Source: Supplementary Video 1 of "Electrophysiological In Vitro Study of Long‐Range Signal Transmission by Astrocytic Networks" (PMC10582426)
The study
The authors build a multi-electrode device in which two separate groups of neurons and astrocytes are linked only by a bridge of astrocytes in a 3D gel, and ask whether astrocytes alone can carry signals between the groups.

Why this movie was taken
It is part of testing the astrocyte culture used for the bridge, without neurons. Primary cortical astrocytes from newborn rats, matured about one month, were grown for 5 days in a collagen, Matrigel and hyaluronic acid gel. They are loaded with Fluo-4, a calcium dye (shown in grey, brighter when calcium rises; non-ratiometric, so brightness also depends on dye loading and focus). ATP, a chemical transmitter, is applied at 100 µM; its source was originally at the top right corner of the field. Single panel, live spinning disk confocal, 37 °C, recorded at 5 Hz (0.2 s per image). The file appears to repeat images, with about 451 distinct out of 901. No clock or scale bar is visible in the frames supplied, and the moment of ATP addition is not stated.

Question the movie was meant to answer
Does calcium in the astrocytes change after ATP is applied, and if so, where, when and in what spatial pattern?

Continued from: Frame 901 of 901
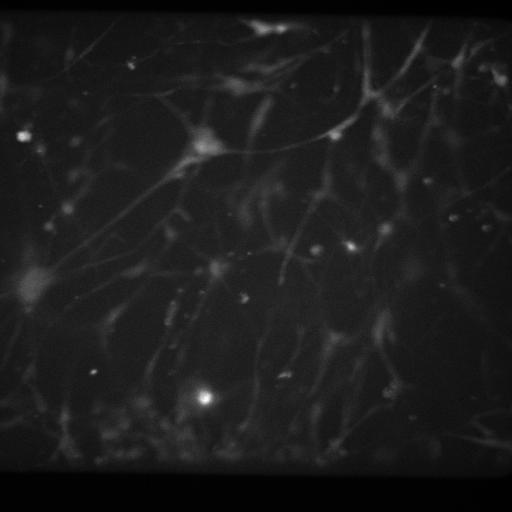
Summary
These astrocytes signal mainly through cytosolic calcium. ATP probably acts on their purinergic receptors, IP3 releases stored calcium, and SERCA and membrane pumps clear it. Times assume duplicated images, about 0.1 s per file frame.

In the first 10 s, only isolated processes and one soma fired, with stable focus. The preparation shifted at about 12 s, perhaps as ATP was added, and an upper-left process fired at once. From about 17 s, calcium rose near the ATP corner and recruited cells across the field within about 5 s; most were recovering by 24-25 s. Processes near the source fired again at 24 s and a lower astrocyte at 26 s. The large left astrocyte responded again from about 32 s. Two somata toward the centre followed at 36-37 s, and the upper-central cell's rise ran out along its curved process by 40 s.

A sudden whole-field dimming at about 47 s was probably optical. Later activity was scattered: the curved process at about 52, 64 and 77-80 s, the upper-central soma at 70 s, and several cells in loose succession from 80 s to the end. Slow brightening after 47 s mostly reflects focus drifting back.

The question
Yes for a rise, less certainly for its cause. Calcium very probably rises because of ATP, but the addition is unmarked, so latency and causation cannot be established; if the shift at frames 115-123 is the addition, the first response near the source follows by about 5 s. Frames 169-219 show cells recruited progressively later with distance from the ATP corner, with much scatter; the left soma, the slender upper-left cell and some central and lower-right cells come last. Frame 235 shows recovery. Later responses (frames 235-901) are asynchronous and confined to single cells or small groups.

The mechanism of spread remains open. In cultured astrocyte monolayers, calcium waves travel at about 9-23 µm/s (PMC5640625), so crossing more than about 100 µm in this time would be faster than that. Flow-assisted ATP, or a compressed time base, could explain it; there is no scale bar. Left-cell timing in frames 199-223 argues against relay along its straight link. Focus changes prevent simple brightness comparisons with frame 1.

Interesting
1. The large left astrocyte responds twice, about 13 s apart, and its thick lower process brightens before the soma both times. Its store may refill and release again from a peripheral site. I am fairly sure of the repeat and the order, less that the process belongs to this cell. Single-cell labelling with fast volumetric imaging, plus IP3-receptor or SERCA block, would test this.

2. During the second response the signal moves toward the ATP corner, through the left cell's processes and later out along the upper-central cell's curved process. This could mean gap-junction relay or ATP release; confidence is low to moderate, because the upper-central soma rose before either lit process had reached it. Uncaging IP3 in one cell, with connexin blockers or apyrase, would separate these routes.

3. One segment of the curved process fires at least seven times. Some flashes have no matching somatic transient, while those at 40 s and at the end follow a somatic rise. It may be a semi-independent calcium compartment that the soma can also recruit; confidence is moderate to high, because the neighbouring spot stays steady. Membrane-targeted GCaMP with a reference dye, recorded with and without ATP, would test this and distinguish spontaneous firing.

